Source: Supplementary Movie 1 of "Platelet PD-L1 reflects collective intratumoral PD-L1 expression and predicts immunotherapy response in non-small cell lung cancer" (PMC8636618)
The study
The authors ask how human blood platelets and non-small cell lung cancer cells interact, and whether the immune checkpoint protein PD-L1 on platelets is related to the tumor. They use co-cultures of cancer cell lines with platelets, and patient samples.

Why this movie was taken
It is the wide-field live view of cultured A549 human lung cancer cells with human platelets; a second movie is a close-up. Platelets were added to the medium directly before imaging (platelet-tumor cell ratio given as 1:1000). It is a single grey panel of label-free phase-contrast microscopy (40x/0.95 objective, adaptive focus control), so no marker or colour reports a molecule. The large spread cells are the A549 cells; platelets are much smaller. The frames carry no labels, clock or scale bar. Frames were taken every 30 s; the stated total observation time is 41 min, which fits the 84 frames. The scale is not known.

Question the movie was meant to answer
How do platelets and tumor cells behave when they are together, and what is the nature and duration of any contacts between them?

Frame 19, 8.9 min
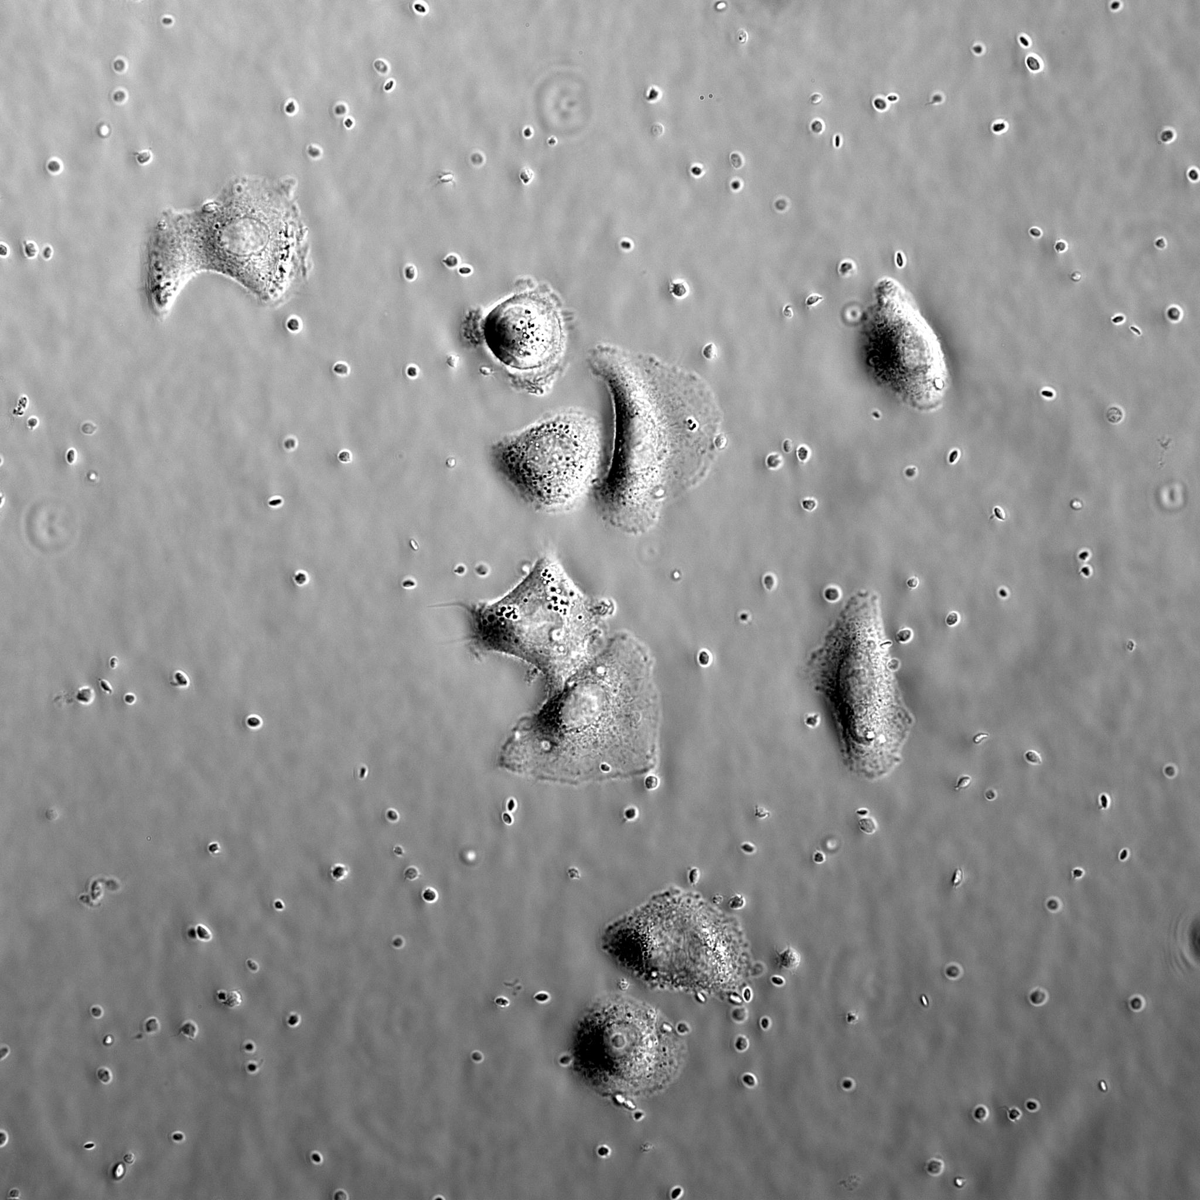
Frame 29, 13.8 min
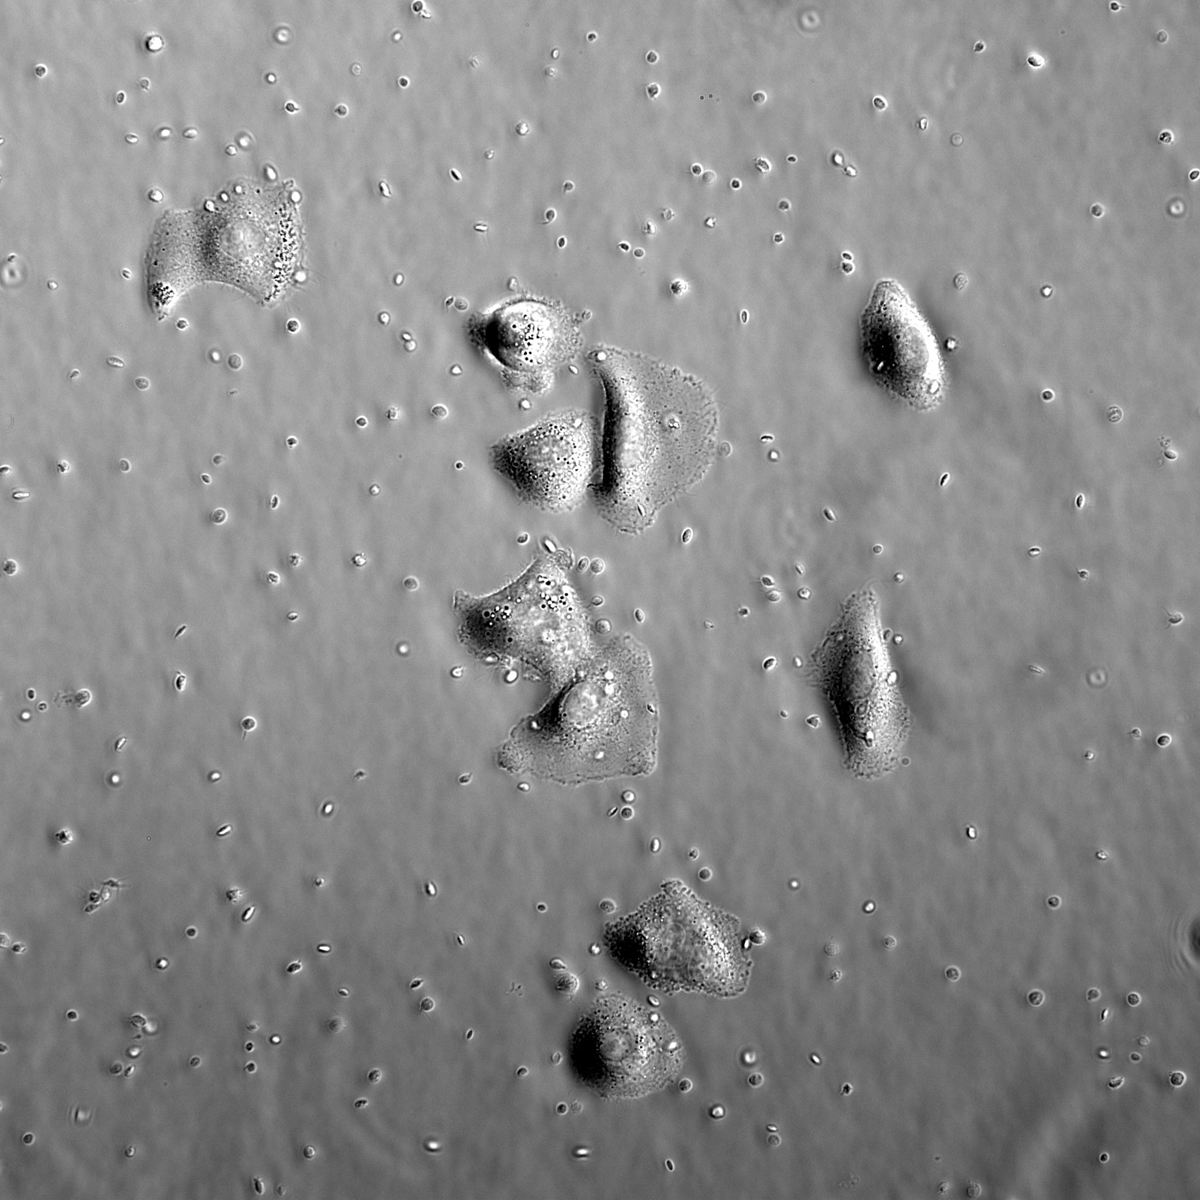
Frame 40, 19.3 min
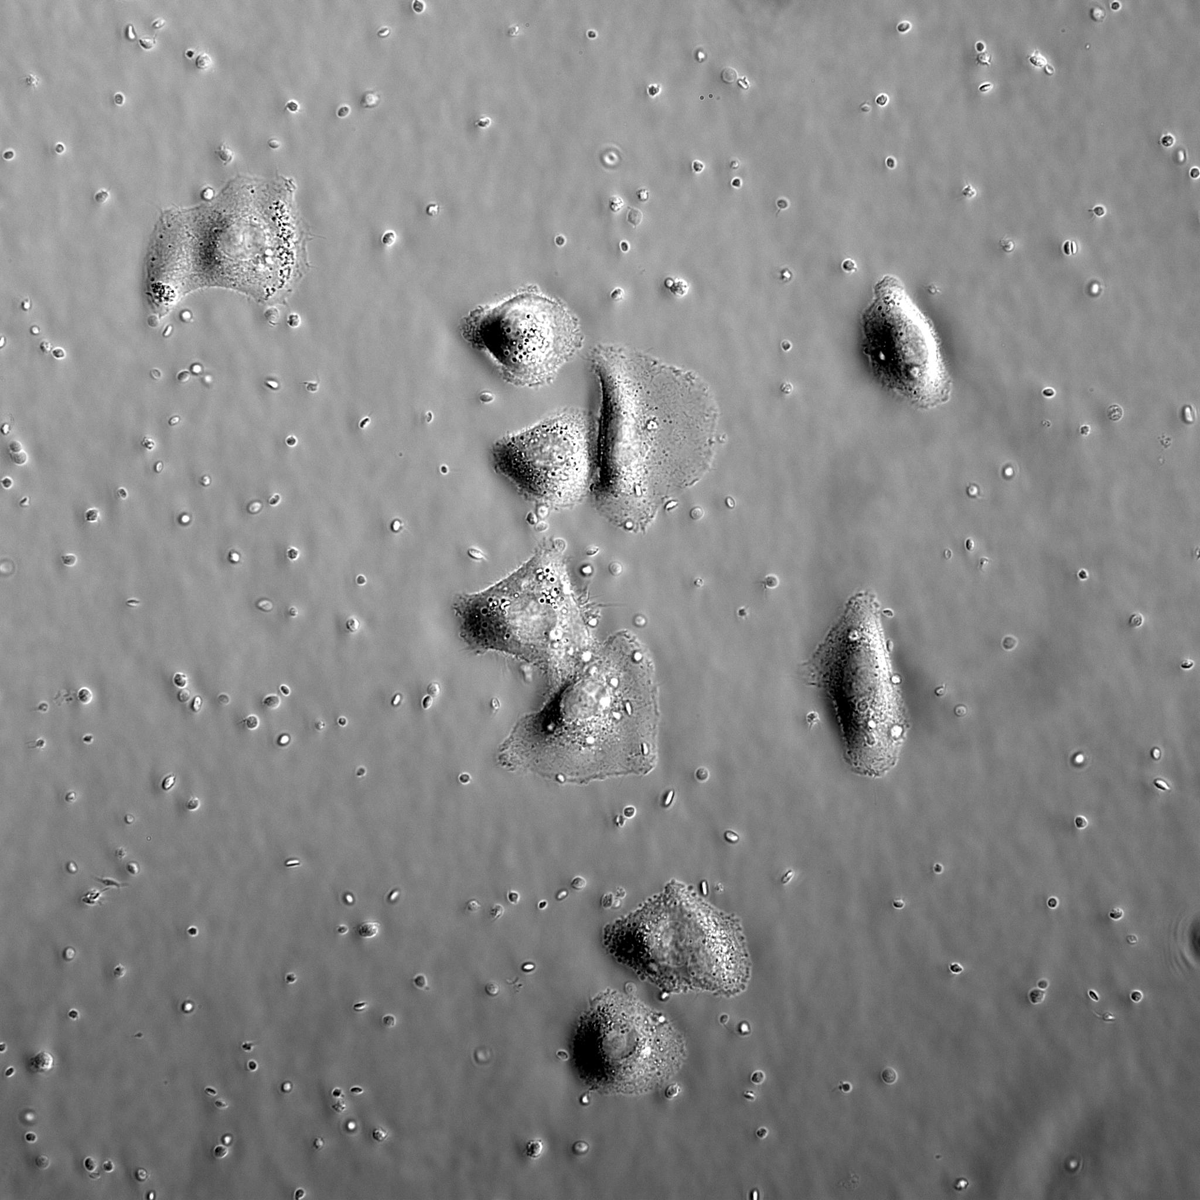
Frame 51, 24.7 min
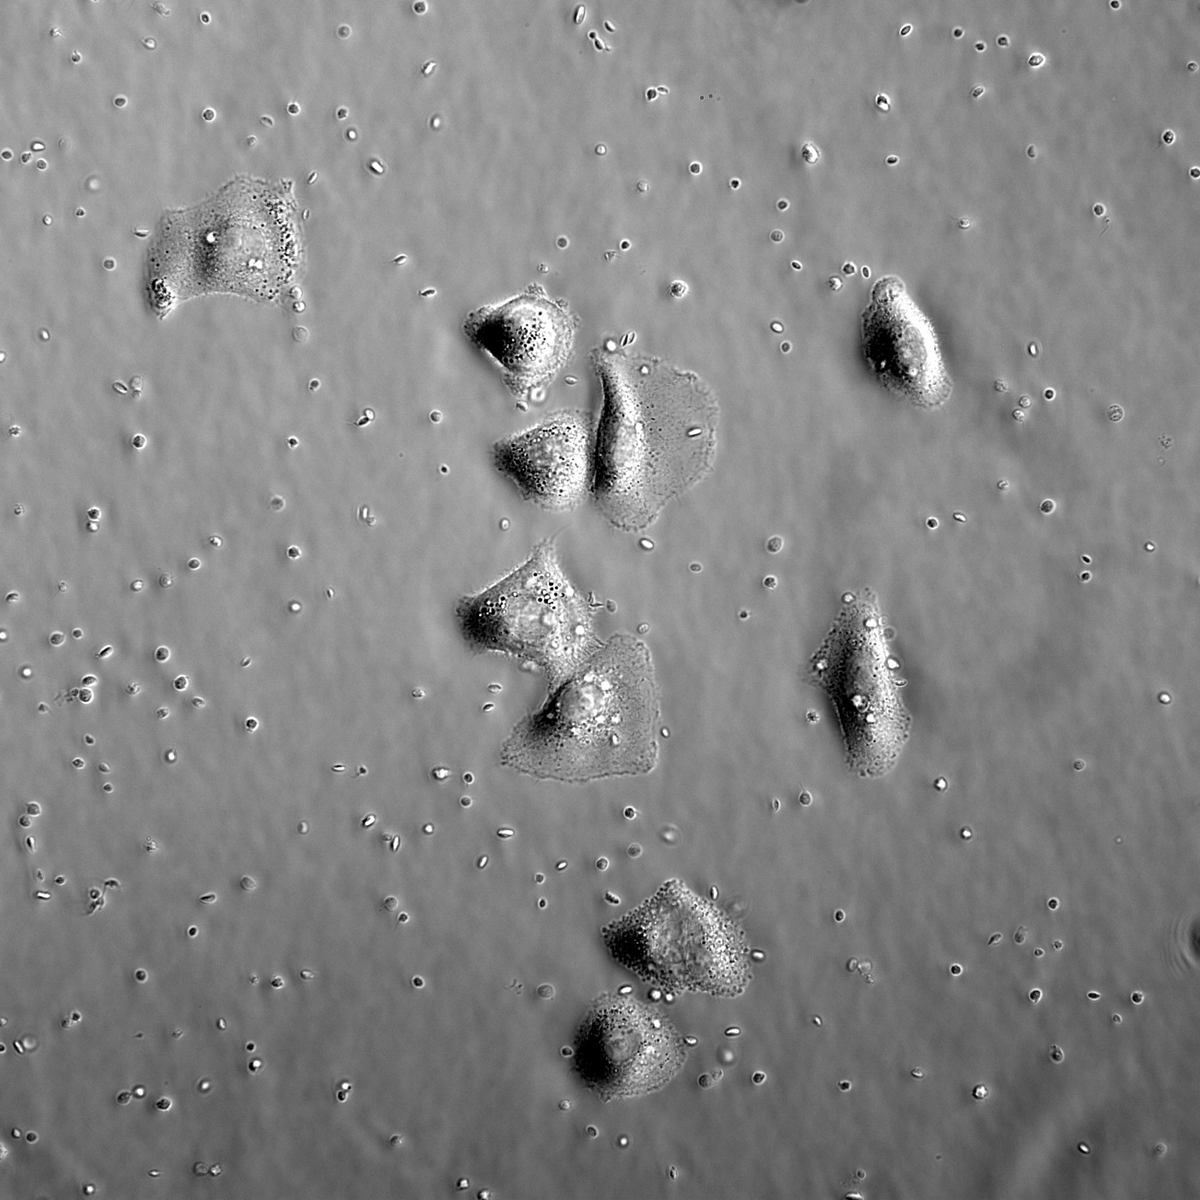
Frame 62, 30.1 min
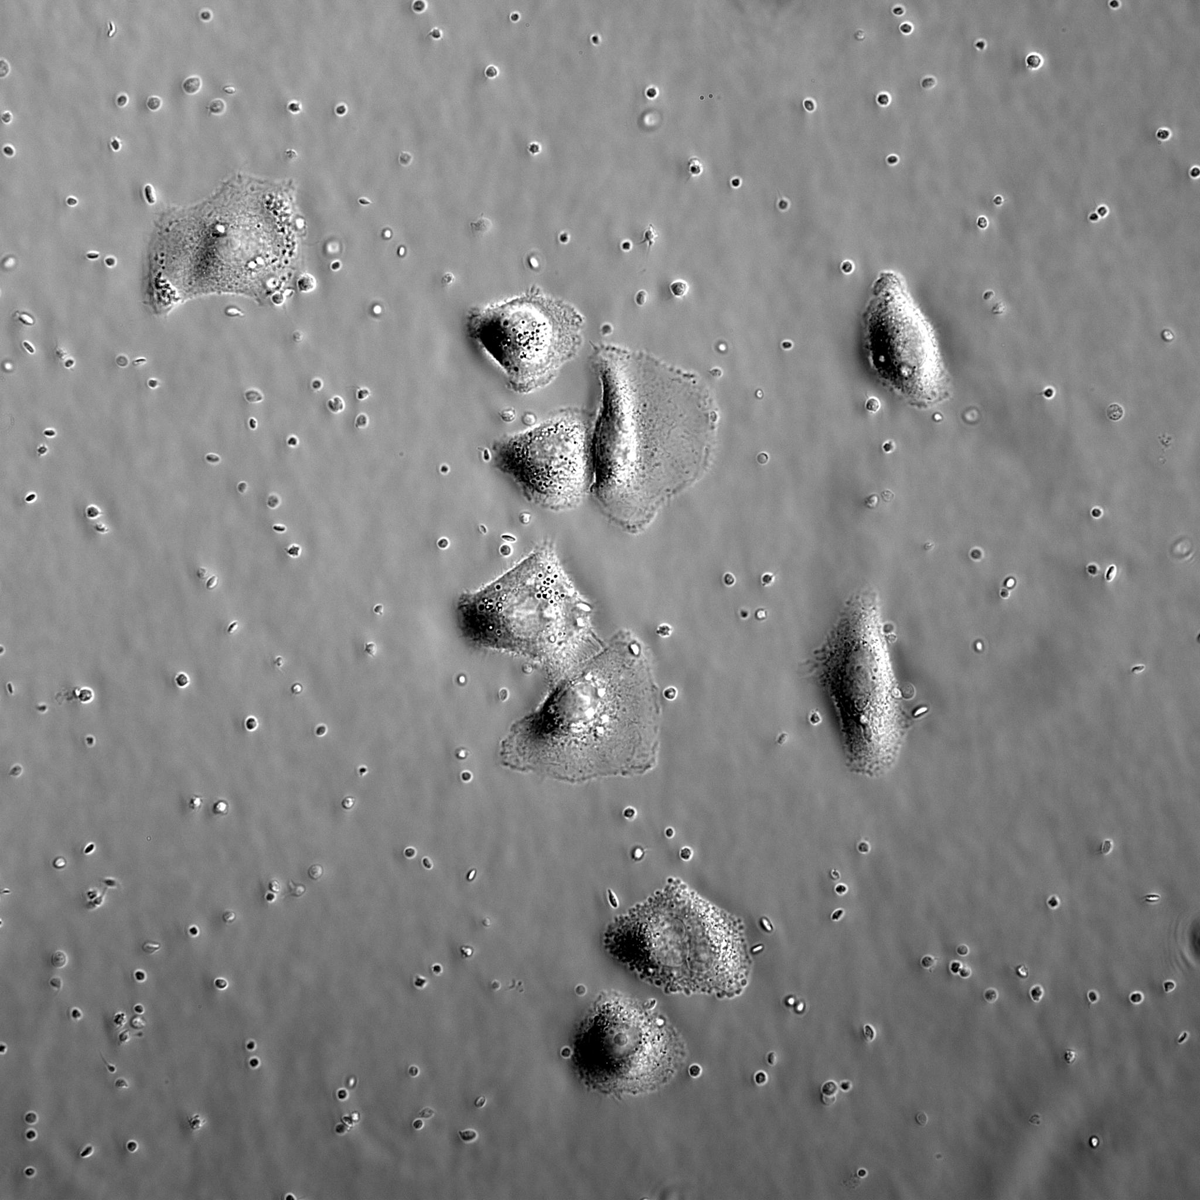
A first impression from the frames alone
One tumor cell carries platelet-sized bodies inward and stores them beside its nucleus. Seen: rods land on the right lamella at about 4.4 and 17.8 min, move inward while tumbling, and join about half a dozen bodies around the nucleus by 30.1 min. Known: actin retrograde flow can drag ligand-coated particles to the lamella base. Inference: this cell may sweep and cap bound platelets, or deliver engulfed ones. Either would convert brief edge contacts into durable perinuclear contact. Replacement between frames is possible, and surface and interior cannot be separated.

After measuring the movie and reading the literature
Some platelets ride inward on lung cancer cells
In one film, three platelet-sized bodies on one lung cancer cell and one on a neighbouring cell moved slowly from the thin outer region toward the nucleus, probably carried by the inward-streaming cell surface, though the cause was not tested and it cannot be seen whether any were swallowed.

What cannot be settled here comes first. There is no actin label, inhibitor, outside-only stain or depth information, so the cause of the movement, and whether any body is inside the cell, are untested.

The movement itself is real, but narrower than first described. On the lower A549 cell, three of six singled-out bodies moved toward the nucleus, two did not and one was lost by the tracker. The two that began at the edge moved inward in all overlapping five-frame intervals, 28 of 28 and 21 of 21. A third began in mid-lamella, wandered and followed, 36 of 41. These tracks were anchored by hand. A kymograph shows two of them without linking, and the authors' dots in Movie 2 match all three, though that movie is a crop of the same recording. A neighbouring cell carried one rod inward, about at right angles to the main direction on the first cell. That makes four bodies on two of about ten cells, in one film.

The lamella's texture also streams inward from one frame to the next while glass is still, which excludes drift and medium flow. Beads on fibroblasts ride the actin network in this way (PMC5299216), so rearward cortical flow is the best explanation. The match is imperfect. One body moves at the texture's speed, but the others appear faster, the fastest about two to four times. At two-frame spacing the flow weakens and vanishes at some points, and at three it cannot be measured. Fast decorrelation may hide some of the flow, but slip, rolling or internal transport are not excluded.

"Stores" is too strong. Perinuclear spots rise from about 2-5 to 7-9, including some nuclear highlights, and persist to the end. Yet at least two bodies arrived near the nucleus without crossing the lamella, others touched the lamella only briefly, and the second cell's rod was gone by frame 50. Whole-platelet internalization by tumor cells has been reported (PMC8899588) and remains possible here.

The paper draws these tracks in Fig. 1i, coloured only by speed. Its text stresses detachment, and about four fifths of contacts in Fig. 1k detach. Inward carriage is not described in the passages and figures examined.

What is left as new is a familiar cell behaviour with platelets as cargo, in very few events. A blind census of all cells, then labelled platelets with an outside-only quencher and an Arp2/3 or myosin inhibitor, would decide whether it matters.

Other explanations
(1) Engulfment early, with inward delivery of vacuoles, as the cause of the motion: about 15%. For: C outruns the measured flow; late perinuclear bodies are bright and compact; whole-platelet internalization by tumor cells is reported (PMC8899588). Against: bodies still switch between rod and disc view during transport. Phase contrast cannot separate surface from interior. Engulfment AFTER surface transport is a separate, untested possibility.

(2) Platelets crawling or rolling by themselves: about 8%. For: C and B exceed the texture speed. Against: they stay unspread and move in the host's texture direction.

(3) Replacement by different platelets in sequence: about 5% for B and C, about 10% for A's early frames. Against: kymograph lines for A and B, median steps 2-3 px. Direct landing near the nucleus does account for part of the cluster (E and its neighbour).

(4) Medium flow or stage drift: <2%. Directions differ within and between cells, glass is still.

(5) Cell-body movement mimicking inward motion: rejected; nuclear texture shifts 5-6 px against 31-45 px after correction.

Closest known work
Nearest, opened: PMC5299216. Beads on the lamellipodium of Swiss 3T3 cells move rearward at 46 nm/s, the same speed as RFP-actin; it also cites fibronectin-coated gold carried rearward. Same: surface-attached particle, inward path. Differs: beads, optical trap, actin label, inhibitors; here living platelets on A549 cells at about 7-20 nm/s (if 0.28 um/px), without label and not always matching the texture speed. Left as new: only the cargo and cell pairing, for 4 bodies on 2 cells.

PMC8899588 (opened by keyword): platelets and tumor lines including A549; contact, fusion and whole-platelet internalization by confocal/EM, with 10-min time-lapse. The returned passages do not describe carriage along the lamella.

PMC2518865 (abstract only): directed surface transport of papillomavirus along actin-rich protrusions of HeLa. PMC3556026 (abstract only): fibronectin/RGD beads on the apical surface.

Searches on platelets and tumor cells gave no direct report of platelet carriage in the titles and openings returned.

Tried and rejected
Automatic blob linking over the cell: identities mixed with granules, not used for rates. Automatic seeded tracker: followed A and C, lost B and E, merged D into A; replaced by anchored tracking, which is not blind. Texture flow at lag 3: decorrelated; at lag 2: weaker and inconsistent. Left body F: stationary after landing. Stage drift, medium flow and nuclear displacement tested and rejected. Not done: census of carried versus detached bodies, tracking in the other 8 or so cells, blind re-tracking.

